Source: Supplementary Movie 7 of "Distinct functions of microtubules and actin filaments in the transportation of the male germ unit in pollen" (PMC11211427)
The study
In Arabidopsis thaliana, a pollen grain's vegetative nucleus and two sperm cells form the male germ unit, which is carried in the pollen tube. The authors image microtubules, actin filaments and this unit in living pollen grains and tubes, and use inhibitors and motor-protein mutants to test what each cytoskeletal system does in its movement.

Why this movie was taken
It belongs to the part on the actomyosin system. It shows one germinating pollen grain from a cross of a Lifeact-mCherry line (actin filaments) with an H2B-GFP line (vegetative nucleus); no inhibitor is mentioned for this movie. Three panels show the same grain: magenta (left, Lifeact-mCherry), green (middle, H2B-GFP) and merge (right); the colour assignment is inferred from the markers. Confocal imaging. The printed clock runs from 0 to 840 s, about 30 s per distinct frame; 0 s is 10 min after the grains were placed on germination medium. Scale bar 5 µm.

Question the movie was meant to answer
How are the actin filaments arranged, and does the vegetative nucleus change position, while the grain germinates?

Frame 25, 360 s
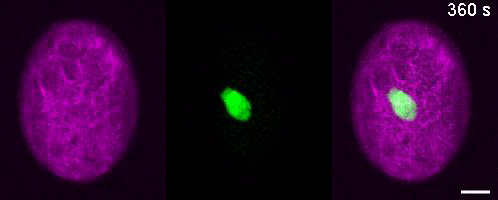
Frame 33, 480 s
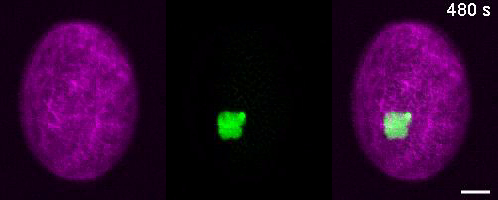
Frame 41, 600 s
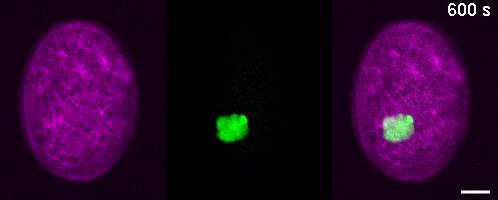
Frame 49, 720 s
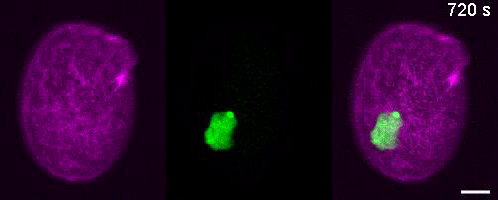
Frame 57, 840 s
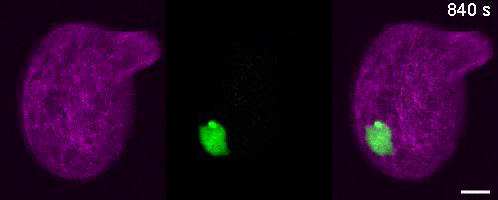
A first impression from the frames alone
The nucleus retreats in two episodes, each overlapping an actin or growth event at the tube flank. Seen: the nucleus first edges toward the pole nearest the future tube. It reverses between 360 and 390 s, the same interval in which the flank Lifeact patch appears, and moves fastest while the patch builds to its 420 s peak. It pauses while the patch is weak. It retreats again from about 600 s as the patch returns and the bulge then tube form, ending close to the opposite edge. The earlier notes say only that the nucleus does not approach; the timing suggests it may be actively repelled or displaced. Inference: the new polar site could set up an actin flow or cytoplasmic counterflow that pushes bulky cargo away while vesicles move in, or the nucleus could be pulled to the far cortex. One grain with two episodes could easily be coincidence.

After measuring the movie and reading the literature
Pollen nucleus retreats as the tube site forms
In this one germinating pollen grain the vegetative nucleus backs away from the future tube in two steps; the paper already reports the backward movement, and the timing here does not show that the actin patch at the tube site pushes the nucleus.

Cause first: no available file can test what pushes or pulls the nucleus. Only this one grain shows actin and nucleus together during germination, and actin flow could not be followed at 30 s spacing.

What is seen, in 1 of 1 grain, is a retreat in two runs. After correcting for grain position, the nucleus is 9.0 µm from the later flank patch at 330 s and 13.4 µm away at 510 s, pauses, then retreats again from 600 s to the end. Both runs point away from the tube. The reversal frame does not depend on which of five flank or tube points is used. Net outward movement is unlikely by sign-flipping alone (p=0.009), less so once memory between steps is kept (0.027-0.049).

The first reader's timing needs correction. Reversal occurs in 330-360 s, the fastest step is 360-390 s, and the step during the final rise to the patch peak is small. The nucleus keeps going as the patch fades and stands still at 750 s while it is bright. In 10 of 12 ways of measuring flank actin, the rise follows the reversal; in 2 of 12, higher on the flank, it comes in the same frame. So the bright patch is a poor candidate for the push, but a wider actin structure stays possible.

Repeats are thin. In Movie 2 the untreated grain gives only 0.6 µm net retreat (1.6 at most), well below my first estimate. The oryzalin grain retreats clearly and then returns. One of two is therefore clear, and it suggests, from one grain, that visible microtubules are not required. My bulge time for that grain conflicts with the outline drawn in Fig. 4a. Movie 1 lacks a nuclear marker, but its flank actin also appears, fades and returns before the bulge, as here.

The paper reports the main finding: movement opposite to the germination site, n=30; backward movement in this movie, with LatB and PBP reducing travel; and a collar-associated shift, with room-making or squeezing offered as reasons. Fig. 6e shows this grain at three times. Both drugs severely impair germination, so their effect may be indirect. The nearest other paper opened, PMC4404733, covers actin and vesicle polarity without this retreat in the passages read.

What is left as new is small: the two-run course and the order of nucleus and patch, in one grain. I put the known actomyosin-dependent retreat at about 70%, driver unresolved, and the novel reading at 8%. Many grains imaged every 2-5 s and aligned to patch onset would decide.

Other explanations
1. The bright patch pushes or squeezes the nucleus (about 10%). For: rises overlap retreat; actin high on the flank crosses threshold at 360 s in 2 of 12 definitions; authors suggest squeezing for microtubules. Against: 10 of 12 put the nucleus first; stationary at 750 s with a bright patch; continued retreat as it fades.
2. Unrelated wander in one grain that happens to match (about 45% for the synchrony; about 5% for the retreat itself). Only two episodes; untreated Movie 2 grain net 0.6 µm.
3. A shared earlier polar cue moves the nucleus and builds actin (about 20% for the synchrony). For: lead of 30-60 s in most definitions. Against: one grain, position-dependent onset, few shifts.
4. Microtubule pulling. Against: retreat also occurs in the oryzalin grain (1 of 1), though it later reverses. Depolymerisation there was not checked by me beyond the lack of visible filaments.
5. Cytoplasmic counterflow: untested. Vacuole displacement: PMC4404733 places the vacuole opposite the tube, which should resist this movement; not measured.
6. Drift or focus: in-plane drift excluded as the main cause; depth motion untestable.

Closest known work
PMC11211427 (opened; the source): same grain, backward VN movement, actin collar and VN shift linked in words, drugs tested. Left over: the two runs and the frame-level order of nucleus and patch, one grain. PMC4404733 (opened, keyword passages): Arabidopsis germinating pollen with actin accumulating opposite the outgrowth site in 35 of 38 grains, vesicles at the site 3-20 min before; no nuclear retreat in passages read. PMC7921805 and PMC4765795 seen only as search abstracts: nuclear or sperm movement in tubes.

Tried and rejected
Withdrawn from the first version: 'about 2.5 µm' retreat for the untreated Movie 2 grain. That came from an outline touching the crop edge and a 27 px bar; re-registered with 29 px it is 13.5 to 14.1 µm from the tube base over 960 s, peaking at 15.1. Also narrowed: 'retreat begins when the oryzalin bulge forms'. My outline moves between 630 and 720 s, but Fig. 4a already outlines a bulge at 390 s, so the two timings conflict. Oryzalin size is uncertain because signal fades and the bottom threshold shifts: raw VN travel 11.3 µm down by 1320 s, about 6 µm relative to the bottom edge; by 1920 s it is back. Rejected: drift as main cause. Failed: Lifeact flow (its shifted-frame control was trivial), first Movie 2 segmentation. Descriptive only: lag +3 p=0.015 among seven lags.

